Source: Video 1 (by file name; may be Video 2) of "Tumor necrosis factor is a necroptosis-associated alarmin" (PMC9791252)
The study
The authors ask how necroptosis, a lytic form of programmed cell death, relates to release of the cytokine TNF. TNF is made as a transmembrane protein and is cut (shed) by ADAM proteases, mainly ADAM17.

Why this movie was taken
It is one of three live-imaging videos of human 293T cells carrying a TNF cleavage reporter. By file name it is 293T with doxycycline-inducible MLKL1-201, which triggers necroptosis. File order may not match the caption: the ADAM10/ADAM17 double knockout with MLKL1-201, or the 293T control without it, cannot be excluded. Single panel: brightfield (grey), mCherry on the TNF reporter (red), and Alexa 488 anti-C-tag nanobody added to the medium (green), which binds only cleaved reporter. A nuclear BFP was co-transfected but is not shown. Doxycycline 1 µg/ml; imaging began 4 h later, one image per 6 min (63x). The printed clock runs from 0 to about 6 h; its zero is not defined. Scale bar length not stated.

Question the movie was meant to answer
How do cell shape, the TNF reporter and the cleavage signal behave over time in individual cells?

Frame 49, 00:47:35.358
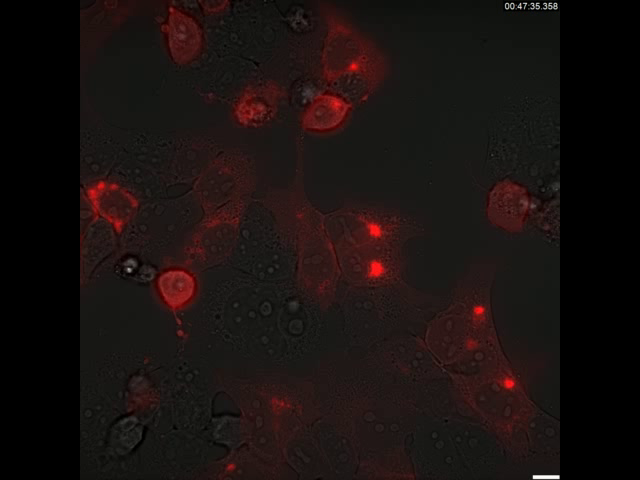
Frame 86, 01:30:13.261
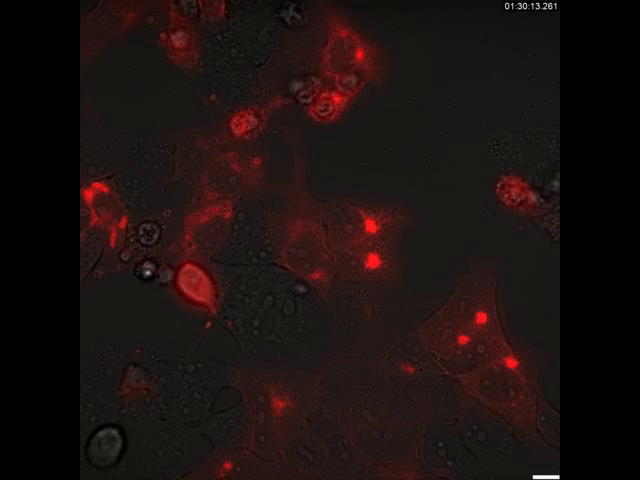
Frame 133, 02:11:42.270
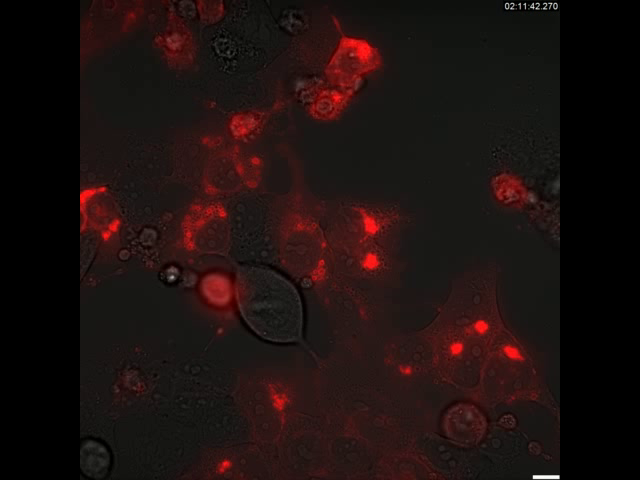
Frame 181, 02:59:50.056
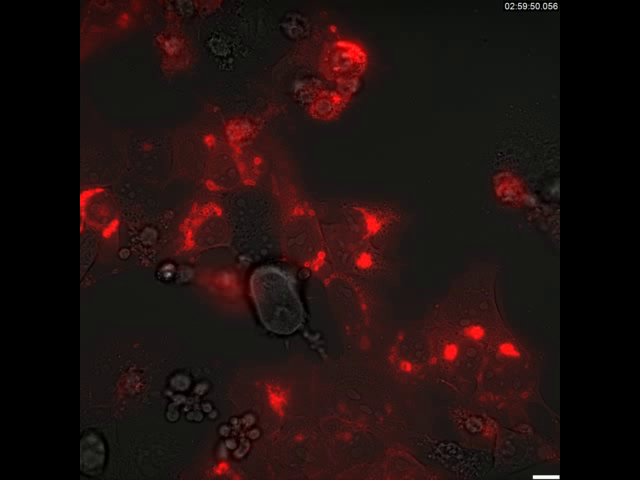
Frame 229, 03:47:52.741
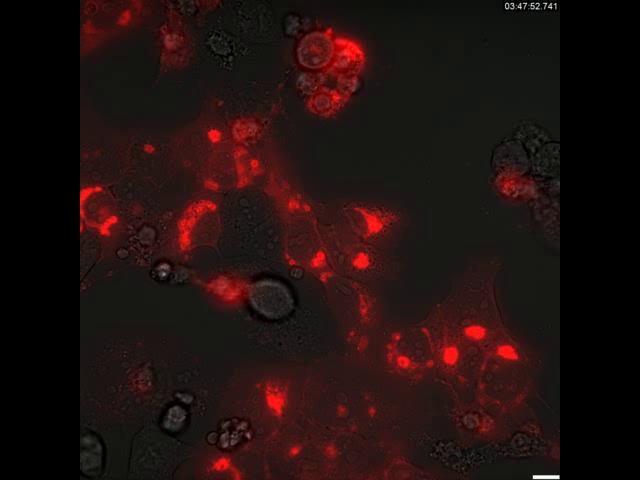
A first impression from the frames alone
Vesicle-loaded cells die by persistent blebbing rather than granular collapse. The lower central cell fills with reporter-lined vesicles from about 0:42, contracts at 4:00 and blebs to the end. The upper one holds larger reporter bodies, contracts between 4:18 and 4:24, then also blebs. Neither shows the smooth-to-granular switch seen within 6-12 min in several cells without visible vesicle loading. This suggests that endomembrane state helps set the mode of death, perhaps by diverting MLKL1-201 to internal membranes or supplying membrane for repair. That is inference from two cells. The two unlabelled sisters at lower left also bleb, so visible reporter vesicles are not required.

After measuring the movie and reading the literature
Blebbing deaths not tied to reporter-filled vesicles
Two cells packed with reporter-lined vesicles shrink and bleb while seven scored neighbours collapse into granular remnants, but two cells with almost no reporter also bleb, a third loaded cell does not, and two dying cells in the movie taken to be the control bleb too, so a link between vesicles and the way of dying is not shown.

What would decide this is not in the movie: there is no caspase readout, permeability dye, MLKL label or organelle marker. What follows rests on shape in a few cells, scored by eye.

The observation is partly right. Two central cells fill with reporter-lined vesicles over three hours. The lower retracts at frame 236 and blebs from 242; the upper contracts by 260 and is a milder, mixed form. Seven other scored cells collapse into granular remnants. "Persistent" needs trimming: bleb outlines last to the end, but vigorous movement fades after about 30 min (0.93 to 0.40 and 0.77 to 0.36), and lower values cannot be told from those of living or granular cells.

The link to vesicles is not supported. Of 3 loaded cells that contracted or rounded, 2 bleb; the left-edge cell balloons smoothly to the end of the movie. Of 9 others, 2 bleb, the unlabelled sisters, and they bleb hardest. The count leans the first reader's way, and the loaded pair have the highest reporter roughness of the reporter-visible dying cells. But chance alone would give such a split often (about 0.24 one-sided, by hand), the cells are not independent, and load runs with expression and with late death. The loaded pair died near 4:00-4:20; all seven granular deaths came before 3:00.

The identity of the movie can be settled. Green never rises here, rises late in Video_2 and early and strongly in Video_3, and Fig 5A's knockout panel shows these very cells. This is the ADAM10/ADAM17 double knockout, so the caption order does not fit the files. Video_2 is the control by elimination. There, 2 of 2 dying reporter-positive cells followed contract and bleb. If it is the control, blebbing does not need the death construct. Two cautions: both cells carry bright reporter bodies, and one gains green steeply, as the paper describes for necroptosing cells.

My best reading, at about 55%, is a mixture of lytic collapse and an apoptosis-like death, the latter inferred from shape. Next comes MLKL1-201 death differing in dose or repair (about 27%); burst and sustained modes in single necroptotic cells are in print (PMC6203740). Published lysosome work has large fused vesicles promoting MLKL death, the opposite of diversion (PMC10782024).

The paper prints these cells but, in the passages read, says nothing of vesicles or death shape. What remains is small: an untested shape difference in four blebbing cells, and mislabelled video files.

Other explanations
1. Both shapes are MLKL1-201 deaths differing in dose or membrane repair (about 27%). For: burst and sustained release in single necroptotic cells, the sustained form needing CHMP4B (PMC6203740); the upper cell is mixed. Against: 2 of 2 Video_2 deaths bleb, if Video_2 is the control. Untested.

2. Vesicle or endomembrane state sets the mode (about 8%). For: 2 of 3 loaded cells bleb against 2 of 9 others; the two have the highest roughness of the reporter-visible dying cells; MLKL reaches lysosomes in other systems. Against: the 2 unlabelled blebbers and the left-edge cell. Confound: the loaded pair died at about 4:00-4:20, while all 7 granular deaths came before 3:00. MLKL and compartments are not imaged.

3. Vesicle load marks late survival or high expression, not mode (the remainder, about 10%, overlaps with the best reading). For: other loaded cells, such as the right-centre one, live to the end.

4. Artefact of saturation or repeated frames as the whole account (under 5%). The blebs are plain in brightfield.

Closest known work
Nearest opened: PMC6203740 (passages): burst (7 min) and sustained (109 min) HMGB1 release in single necroptotic L929 cells; Chmp4b knockdown abolishes the sustained mode. Same: two modes in one population. Differs: release kinetics, not shape; no vesicle load. What is left as new here: only an untested shape difference in a few knockout cells.
PMC10782024 (opened, passages): activated MLKL, including a dimerisable N-terminal form, goes to lysosomes, which cluster and fuse into large vesicles before lysis. Same: large vesicles before MLKL death. Differs: they promote necroptosis, not divert it; compartment identified.
PMC7305196 (opened, passages): Golgi, microtubule and actin routes carry MLKL to the plasma membrane. Differs: timing and threshold, not shape.
PMC4725247 (opened, passages): MLKL residues 1-201 kill HEK293T cells; no passage on blebbing found.
Abstracts only: PMC8816944 and PMC7486371 (MLKL on endosomes); PMC6551822 and PMC9622947 (necroptotic bubbles, ESCRT repair); PMC8087448 (ROCK1 cleavage needed for apoptotic contraction and blebbing).

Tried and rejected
Brightfield motion and texture without registration: neighbours and drift inflate it; replaced by a check. The registered measure separates states only in the first 30 min. Red roughness as a predictor: it ranks the two loaded blebbers highest among reporter-visible dying cells but the sisters lowest, so it does not order the modes. Top-left cell as a vacuole-loaded counter-case: its round bodies may be surface blebs, not used. Top-right cell as a counter-case: its reporter mass is compact and its roughness is 12.0, so it counts as not vesicle-loaded. A search on TNF build-up in ADAM17-deficient endosomes found nothing relevant. Video_3 was not scored. No tool calls remained for further tests after the first hand-in.

